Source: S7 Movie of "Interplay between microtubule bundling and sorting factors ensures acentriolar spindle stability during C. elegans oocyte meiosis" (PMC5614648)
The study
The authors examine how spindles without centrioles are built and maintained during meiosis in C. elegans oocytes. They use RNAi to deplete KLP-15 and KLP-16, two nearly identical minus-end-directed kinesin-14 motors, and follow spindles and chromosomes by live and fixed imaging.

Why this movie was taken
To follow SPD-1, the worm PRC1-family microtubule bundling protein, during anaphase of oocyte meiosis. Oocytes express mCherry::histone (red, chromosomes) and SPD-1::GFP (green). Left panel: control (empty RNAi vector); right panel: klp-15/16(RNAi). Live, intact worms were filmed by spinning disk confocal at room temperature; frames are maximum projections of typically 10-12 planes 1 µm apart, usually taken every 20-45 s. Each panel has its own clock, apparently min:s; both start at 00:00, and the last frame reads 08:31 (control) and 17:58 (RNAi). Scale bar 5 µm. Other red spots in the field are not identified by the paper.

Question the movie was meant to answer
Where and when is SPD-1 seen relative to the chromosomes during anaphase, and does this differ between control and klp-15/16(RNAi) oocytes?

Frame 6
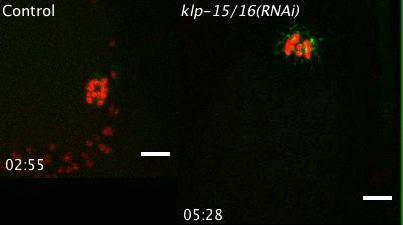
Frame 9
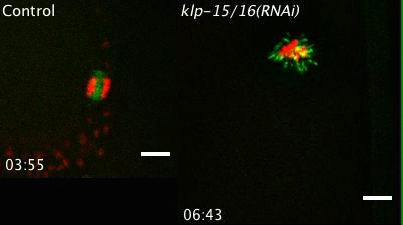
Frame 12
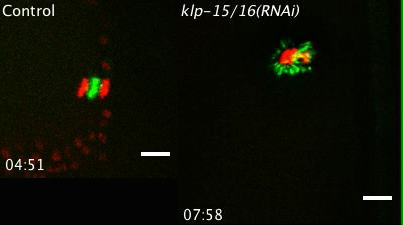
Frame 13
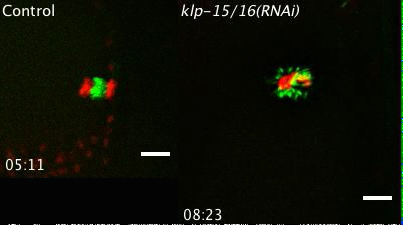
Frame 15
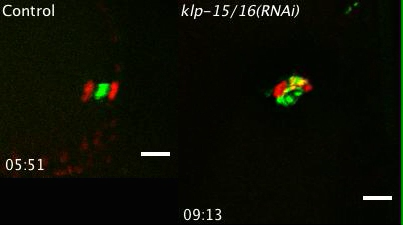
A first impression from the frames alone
SPD-1 starts as an outer shell of radiating streaks and ends between the chromosomes: the arrangement turns inside out. Seen: at first recruitment (05:03-08:23) most SPD-1 streaks lie outside one chromosome mass and point outward. By 10:53-11:43 the chromosomes lie outside and SPD-1 lies between them. Control loads SPD-1 between two rows. Established: PRC1 proteins prefer antiparallel overlaps. Inference: either the streaks move inward and coalesce, or the chromosomes migrate out through the shell along bundles that align. The movie suggests some of each: at 08:48-09:13 chromosomes form an arch around looped bundles. This would be midzone building by self-organisation without kinesin-14.

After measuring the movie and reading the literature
Scattered bundling-protein streaks gather between separating chromosomes
In one worm egg lacking two kinesin-14 motors, a microtubule-bundling protein first appears as scattered streaks around and through the chromosome clump, and the array then shrinks and lines up between chromosome groups as they move apart, a sequence the source paper already shows in outline.

What cannot be tested here comes first. The movie is one projected oocyte with SPD-1 and chromosomes only; it has no z-stack, no tubulin and no way to mark a streak. Streaks could not be followed beyond one or two 25-s frames. Cause and origin of the midzone are therefore inferred.

C. elegans oocyte spindles form without centrioles. With kinesin-14 KLP-15/16 depleted, they collapse to a disordered microtubule ball, yet chromosomes often still separate. The reader proposed that SPD-1, a PRC1-family bundler, begins as an outer radial shell and turns inside out.

A change in position is real in this oocyte (1 of 1). The share of SPD-1 outside the chromosome outline rises to 0.63 at 07:33-07:58 and falls to 0.17 by 09:38. Part of that fall comes from the outline growing as chromosomes spread. But SPD-1 also contracts about its own centre, its half-signal radius going from 12.1 to 8.4 px by 10:53 and about 7 later, while its total stays near constant to 10:53. Both gathering of the array and outward chromosome movement contribute. In the control oocyte SPD-1 loads between the rows from the start.

A shell is not supported. SPD-1 is brightest inside the outline in 18 of 18 frames profiled. Three results go the other way: an excess outside in frame 5, a weak rim just outside the outline in seven frames, and a void over one chromosome mass in frames 11-13. The fair description is a filled star wider than the compact chromosome clump, with projection leaving doubt. Radial order is significant in 2 of 5 testable frames, on 7 and 5 streaks, and absent at first recruitment.

The one informative other movie, S6 (tubulin, one oocyte), shows a ball that fills and surrounds the chromosomes contracting until 0.01-0.02 of signal is outside. S1 and S2 do not show it. Fixed balls in the paper are filled. The likeliest account is that SPD-1 bundles this existing ball, which contracts and aligns as chromosomes move out. Turnover, with outer streaks lost and inner ones growing, fits nearly as well.

The paper has the sequence. Fig 4D prints this movie, and its legend gives loading all over, long bundles, alignment and segregation in 4/4 movies. Fig 5 tests SPD-1 and KLP-18, and Fig 8 draws the model. PMC8963883 reports another late self-built spindle with SPD-1 between chromosomes. What is left is a possible brief radial stage, too few streaks to carry weight.

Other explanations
1. True hollow shell that inverts. For: up to 63% of signal outside, weak rim in frames 6-10, 12, 13, excess outside in frame 5, brief radial layout. Against: highest density inside the hull in 18 of 18 frames profiled; filled tubulin balls in fixed cells. Projection prevents exclusion. About 12%. 
2. Replacement: outer streaks dissolve while inner bundles grow. For: pattern correlation is 0.36-0.64 at one frame, 0.20-0.48 at two, near the five-frame level of 0.14-0.34, so streaks are not followable; steady total fits balanced turnover as well as transport. Needed test (photoconversion) not available. As the main process about 30%; it can hold together with the array-level account, so these figures overlap. 
3. Viewing angle: a tilted or end-on midzone rotating into view. For: spindle moves and turns between 07:58 and 09:13. Against: a parallel array seen end-on gives dots, not streaks spreading in several directions. Not testable without z. About 8%. 
4. Chromosome motion alone through a static array. For: hull growth explains part of the falling share. Against: SPD-1 half-signal radius itself falls from 12.1 to 6.8-8.4 px. About 3%.

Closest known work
Nearest: PMC5614648 (source, opened): same movie, same sequence, with SPD-1 and KLP-18 tests; differs in calling early bundles random and not measuring position. Left as new: only the measurements and a possible 25-50 s radial stage. 
PMC8963883 (opened, passages): after dynein removal in klp-18(RNAi), mini anaphase spindles form from broken-down monopoles with SPD-1 between segregating chromosomes, dependent on BMK-1; SPD-1 is absent before segregation there, whereas here it first surrounds the clump. 
PMC10775986 (opened, passages): SPD-1, BMK-1, KLP-19 redundancy; cites the source for a SPD-1 role in pushing chromosomes apart only without kinesin-14. 
PMC5684144 (opened, passages): wild-type oocyte central spindle drives segregation; poles dispensable. 
PMC6616649 (not opened, abstract in search): PRC1 and KIF4A self-organise midzone bundles in vitro.

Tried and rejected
First radius script lost chromosome pieces after frame 17 and, at early frames, picked up other objects; replaced by the hull measure. Concern that the falling outside share only reflects hull growth: partly true, but the hull-independent radius also falls. Hollow shell by profile: not found overall, with a weak rim in seven frames. Streak tracking: failed. Radial test by streak: 2 of 5 testable frames. Red bleed-through: small, 3,375 units at frame 4 against 60,000 or more. Control frames after 08:31 are repeats and were ignored. Correction to my first version: the outward decline in brightness is not monotonic in several frames.

